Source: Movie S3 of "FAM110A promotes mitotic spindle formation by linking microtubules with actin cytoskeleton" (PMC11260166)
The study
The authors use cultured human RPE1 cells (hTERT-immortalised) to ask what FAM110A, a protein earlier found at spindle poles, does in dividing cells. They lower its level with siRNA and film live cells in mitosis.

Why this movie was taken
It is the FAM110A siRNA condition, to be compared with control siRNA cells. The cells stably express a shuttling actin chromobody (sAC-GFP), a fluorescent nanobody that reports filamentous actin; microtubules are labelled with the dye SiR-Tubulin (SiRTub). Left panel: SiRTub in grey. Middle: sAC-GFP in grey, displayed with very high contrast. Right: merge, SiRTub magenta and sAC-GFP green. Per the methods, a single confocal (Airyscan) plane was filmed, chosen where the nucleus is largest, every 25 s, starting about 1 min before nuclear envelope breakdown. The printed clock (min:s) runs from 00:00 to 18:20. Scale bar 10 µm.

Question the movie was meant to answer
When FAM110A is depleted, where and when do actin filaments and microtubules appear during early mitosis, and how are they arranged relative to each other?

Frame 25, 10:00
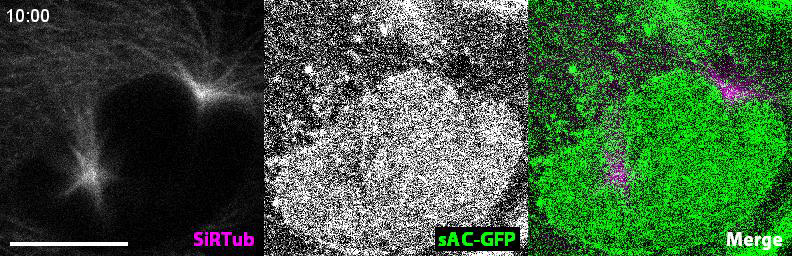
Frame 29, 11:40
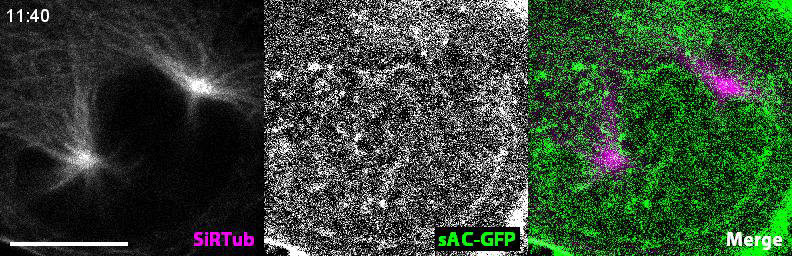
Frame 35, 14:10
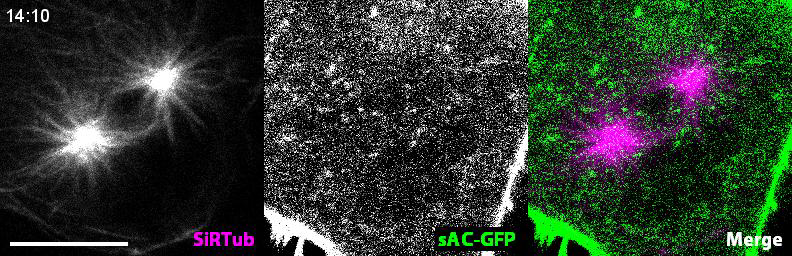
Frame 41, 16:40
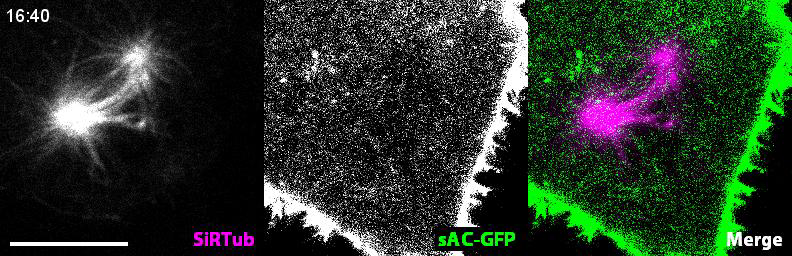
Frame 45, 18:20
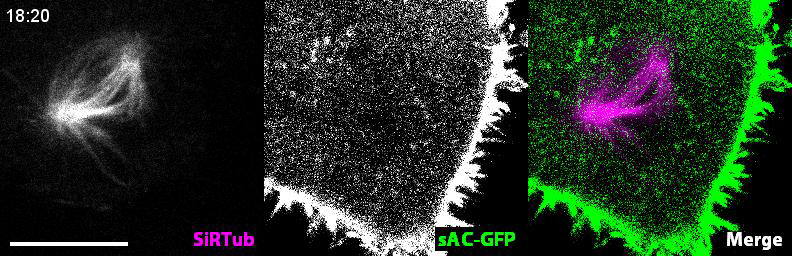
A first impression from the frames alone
A free-standing bright microtubule segment is drawn to the spindle as a loop and then joins both poles. At 15:25 a short bright SiRTub segment lies apart from both asters, with thin fibres from the brighter pole pointing toward it at 14:35 to 15:25. At 15:50 a hooked loop lies in this area, roughly 1.5 µm nearer the pole-to-pole axis; at 16:40 a bundle there ends in a bright dot, and by 17:05 it reaches the second pole. If this is one object, it moves inward by about 2 µm in about 75 s. Kinetochores and chromatin are known to nucleate short microtubules that astral fibres catch and dynein carries poleward, so this may show capture of such a fibre with almost no actin beside it. Its identity across frames is inferred from one plane sampled every 25 s.

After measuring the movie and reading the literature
Bright fibre piece appears tethered to a pole
In one dividing human cell with little FAM110A, a short stretch of microtubules beside the spindle suddenly brightens, but in this one optical slice it is joined by a dim fibre to a spindle pole, so the capture of a free piece is not shown.

The missing tests come first: there is no z-stack, no kinetochore or plus-end marker, and only one cell with one event. What the bright piece is, and what moves it, cannot be settled here.

In early mitosis microtubules from the poles must find chromosomes, and short ones that form at kinetochores are later joined to the spindle. The first reader saw a possible capture of such a free piece in a FAM110A-depleted cell.

The piece is real. At 15:25 a 1.7 µm segment stands out well above other spots outside the asters. But in this plane it is not free: a dim fibre joins it to the brighter pole, 32-43 grey levels in cross-section and about 34 at its weakest point, over a background near 10. One frame earlier a thin fibre lies on the line where the segment will appear (21 versus 6-8.5 just above it), though none is there at 14:35. That fibre is faint, and about 1 in 20 lines rotated around the pole is as bright, mostly from one neighbouring fibre, so its identity with the later fibre is likely rather than proved. The segment region then brightens about eight-fold in 25 s, which speaks for local assembly, bundling, or a fibre tilting into view.

At 15:50 a loop is already linked to both poles, earlier than the reader stated. If the brightest spot is one object, it approaches the pole axis by 1.5 µm in one interval and by only 0.4 µm in the next three, while the spindle shortens. That is not sustained transport. No actin enrichment was found at the segment.

Similar bright stretches are visible by eye in 2 of 5 other movies, an untreated control and a CK1-inhibited cell, and not in S2 or S4. My attempt to measure them was uninformative. The look is therefore not confined to this movie, but no rate or FAM110A effect can be stated.

The simplest account, about 65% likely, is an attached fibre thickening and bending to meet the other pole's fibres. Kinetochore-side assembly on or next to it remains possible. Fig. 4B appears to show the same cell but stops before this event, and Suppl. Fig. 4 quantifies actin only. Bundling driven by kinetochores, nucleation at kinetochores, and capture are established. Observation partly confirmed; free-fibre capture not supported; little left as new.

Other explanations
1. Short microtubules assembled near a kinetochore and were caught by the fibre between 15:00 and 15:25, or assembled on it (about 20%). For: abrupt brightening, a bright piece on a much dimmer link, one 1.5 µm inward step. Against: the link is already there in the first frame in which the piece is seen, a fibre lies on the line before it, and steady poleward transport is not seen. No marker to test it.
2. Different objects in successive frames, joined only by projection or focus change (about 10%). For: one slice, 25 s sampling, a rounding and shortening cell. Against: link and segment lie on one continuous ridge in frame 38. Focus change may also contribute to the brightening under any explanation.
3. Remnant of the peripheral array drawn in (about 5%). For: S9 shows a nuclear-edge arc joining the spindle, S5 peripheral clusters. Against: here the curved peripheral fibres stay apart, at y about 200-220.
4. Noise, repeated frames, saturation: rejected.
5. Actin guidance at the segment: no enrichment found, but the channel is noisy and I did not show that this box test detects a known filament, so weak actin is not excluded.

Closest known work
Nearest opened: PMC9701229 (passages). Same: kinetochores and chromosomes turn prometaphase microtubules into bundles linking the poles, in HeLa with a check in RPE1 with SiR-tubulin. Differs: averages over PRC1-marked bundles, no single fibre followed. It cites Sikirzhytski 2018 (microtubules assemble near most kinetochores in early prometaphase in human cells) and Renda 2022 (non-centrosomal microtubules at kinetochores); these were seen only as reference titles, not opened.
PMC9398449 (opened, passages): metaphase kinetochore microtubules mostly nucleate at kinetochores. Differs: metaphase, modelling and tomography.
PMC10206188 (opened, passages): kinetochore capture then dynein-dependent poleward movement. Differs: kinetochores tracked, not a microtubule segment.
PMC11717264 (opened, passages): bridging fibres and non-centrosomal microtubules in Caco-2. Differs: knockout phenotype.
Left as new: at most one live example in a FAM110A-depleted cell; no new mechanism.

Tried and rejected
Noise and saturation rejected. Steady inward transport rejected: almost all movement is in one interval. Arrival at the second pole at 17:05 rejected: linked at 15:50. Blob lists in S8/S9 mixed the target with poles, fibres, scale bar and text and were not used. The route-brightness comparison is biased toward bright end points and is only supporting. The rotated-line control shows the frame 37 match could arise by chance at about 5%.

